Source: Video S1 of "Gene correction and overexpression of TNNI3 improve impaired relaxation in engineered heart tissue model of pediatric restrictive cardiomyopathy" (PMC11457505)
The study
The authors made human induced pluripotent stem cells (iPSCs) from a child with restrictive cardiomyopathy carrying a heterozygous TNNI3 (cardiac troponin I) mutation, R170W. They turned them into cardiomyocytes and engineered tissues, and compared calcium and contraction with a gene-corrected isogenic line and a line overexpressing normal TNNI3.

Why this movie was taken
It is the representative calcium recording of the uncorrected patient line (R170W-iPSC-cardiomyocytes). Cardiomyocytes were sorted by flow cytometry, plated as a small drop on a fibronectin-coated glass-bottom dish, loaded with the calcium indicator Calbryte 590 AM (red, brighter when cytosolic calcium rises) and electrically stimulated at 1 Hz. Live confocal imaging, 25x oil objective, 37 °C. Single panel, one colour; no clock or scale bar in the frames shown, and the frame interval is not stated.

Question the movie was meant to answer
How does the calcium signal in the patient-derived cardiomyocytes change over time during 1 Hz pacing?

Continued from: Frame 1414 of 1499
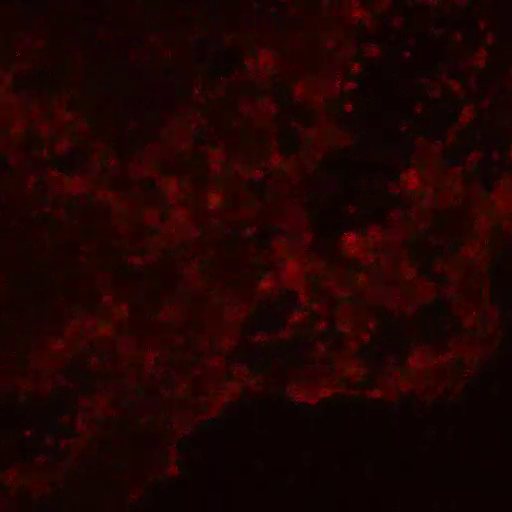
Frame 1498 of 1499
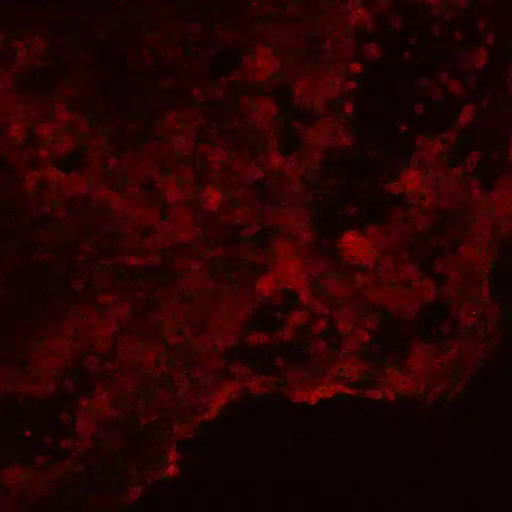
The patient cells finish relaxing from their sixteenth beat, rest, and fire a seventeenth, whose decay lies beyond the movie. Bulk calcium is gone by frame 1428, leaving compact spots that fade by 1442, and the sheet stays diastolic to 1470. Calbryte is up everywhere by 1484, including in the round gap cells. The rounded mass brightens further by 1498 while parts of the sheet and margin begin to dim, repeating its own slow filling.

The fixed spot on the free edge flashes at about 1432, is weak at 1442 and flashes again at 1456, well before the upstroke. Each flash lasts roughly 0.1 s and dies without triggering the sheet, as expected of repeated local calcium release in one cell.

Over seventeen paced beats the cells thus show fast, nearly synchronous release, rapid then tailing removal, and full diastolic recovery, without dropout or build-up. Whether R170W lengthens the transient requires quantified comparison with the corrected line; troponin function and relaxation force are not visible here.

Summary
These patient cardiomyocytes repeat one calcium cycle on each beat. Calbryte 590 reports cytosolic calcium: it is low at frame 1, rises sheet-wide at about frame 30, and nears baseline by 76 to 91. Seventeen beats follow at 90.3 frames each, or one second if every stimulus captures. In cardiomyocytes generally, L-type entry triggers ryanodine-receptor release, and SERCA and the sodium-calcium exchanger then remove the calcium. The fast rise and slower fall fit that sequence, although neither pathway was tested here.

Calcium stays above 90% of its peak for about 0.2 s, has fallen by half about 0.34 s after the upstroke and is down to 10% by about 0.48 s. Compact spots empty last (521, 701), and the sheet then rests (721, 1111) until the next beat. Round cells inside the gaps join in, so excitation reaches them through the field or through unseen contacts. The apparent lower-first spread (391, 661, 931) comes from line-by-line scanning: the delay across the field equals one scan, about 33 ms, and the sheet is otherwise nearly synchronous. The seventeenth beat has only begun to dim at 1498.

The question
The movie answers this well for one field. During 1 Hz pacing, calcium rises within about 0.03 to 0.05 s in most cells, holds a broad peak, falls rapidly, tails off and returns to rest before the next beat. All seventeen transients keep their timing, and their peaks agree within a few per cent, without dropout, alternation or diastolic build-up. No stimulus marker is visible, so 1:1 capture is inferred.

In the paper's matching recording of the gene-corrected line, the peak is shorter, about 0.1 s, and calcium has halved by 0.21 s rather than 0.34 s. The fall from 90% to 10% takes nearly the same time in both, about 0.2 s. The patient field thus holds calcium high for longer rather than clearing it more slowly once the fall begins. In the TNNI3-overexpressing recording calcium halves at 0.31 s, with a rounder peak and a slower fall. R170W raises the calcium sensitivity of skinned fibres (PMC7077804), and a different troponin I mutation strengthens calcium buffering and slows reuptake (PMC6036197), so altered buffering is a possible cause; a longer action potential is another. One field per line, uncalibrated dye and compression do not allow attribution to R170W, and contraction was not measured.

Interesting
Calcium probably enters and leaves nuclei late. Most places that still hold a compact spot about 0.45 s into the beat are the dim centres of ringed cells early in the upstroke (391, 1294; late spots 521, 701). Nuclear calcium is known to rise later and fall more slowly than cytosolic calcium (PMC10046765). Confidence is fairly high, and the corrected line also shows late spots; a nuclear dye would settle it.

The rounded mass beside the central gap fills slowly. It starts with its neighbours to within about one scan, but has reached only about 40% of its peak when sheet cells on its scan level are above 80% (1294, 1384). Slow filling of a thick mass is likelier than late excitation; focus shift is possible, although no sideways movement was found. Z-stacks and a contraction blocker would separate these.

A fixed spot on the free edge flashes in most diastoles (283, 442, 535, 985, 1432), for about 0.1 s, without triggering the sheet, and a round cell in the upper gap does so too (643, 1357). Both also beat with the sheet, so debris is unlikely. Local calcium release is the best reading; sparks recur at the same site in other human iPSC-cardiomyocytes (PMC3567046), but these flashes appear longer. Faster imaging with ryanodine-receptor block and a viability dye would test it.

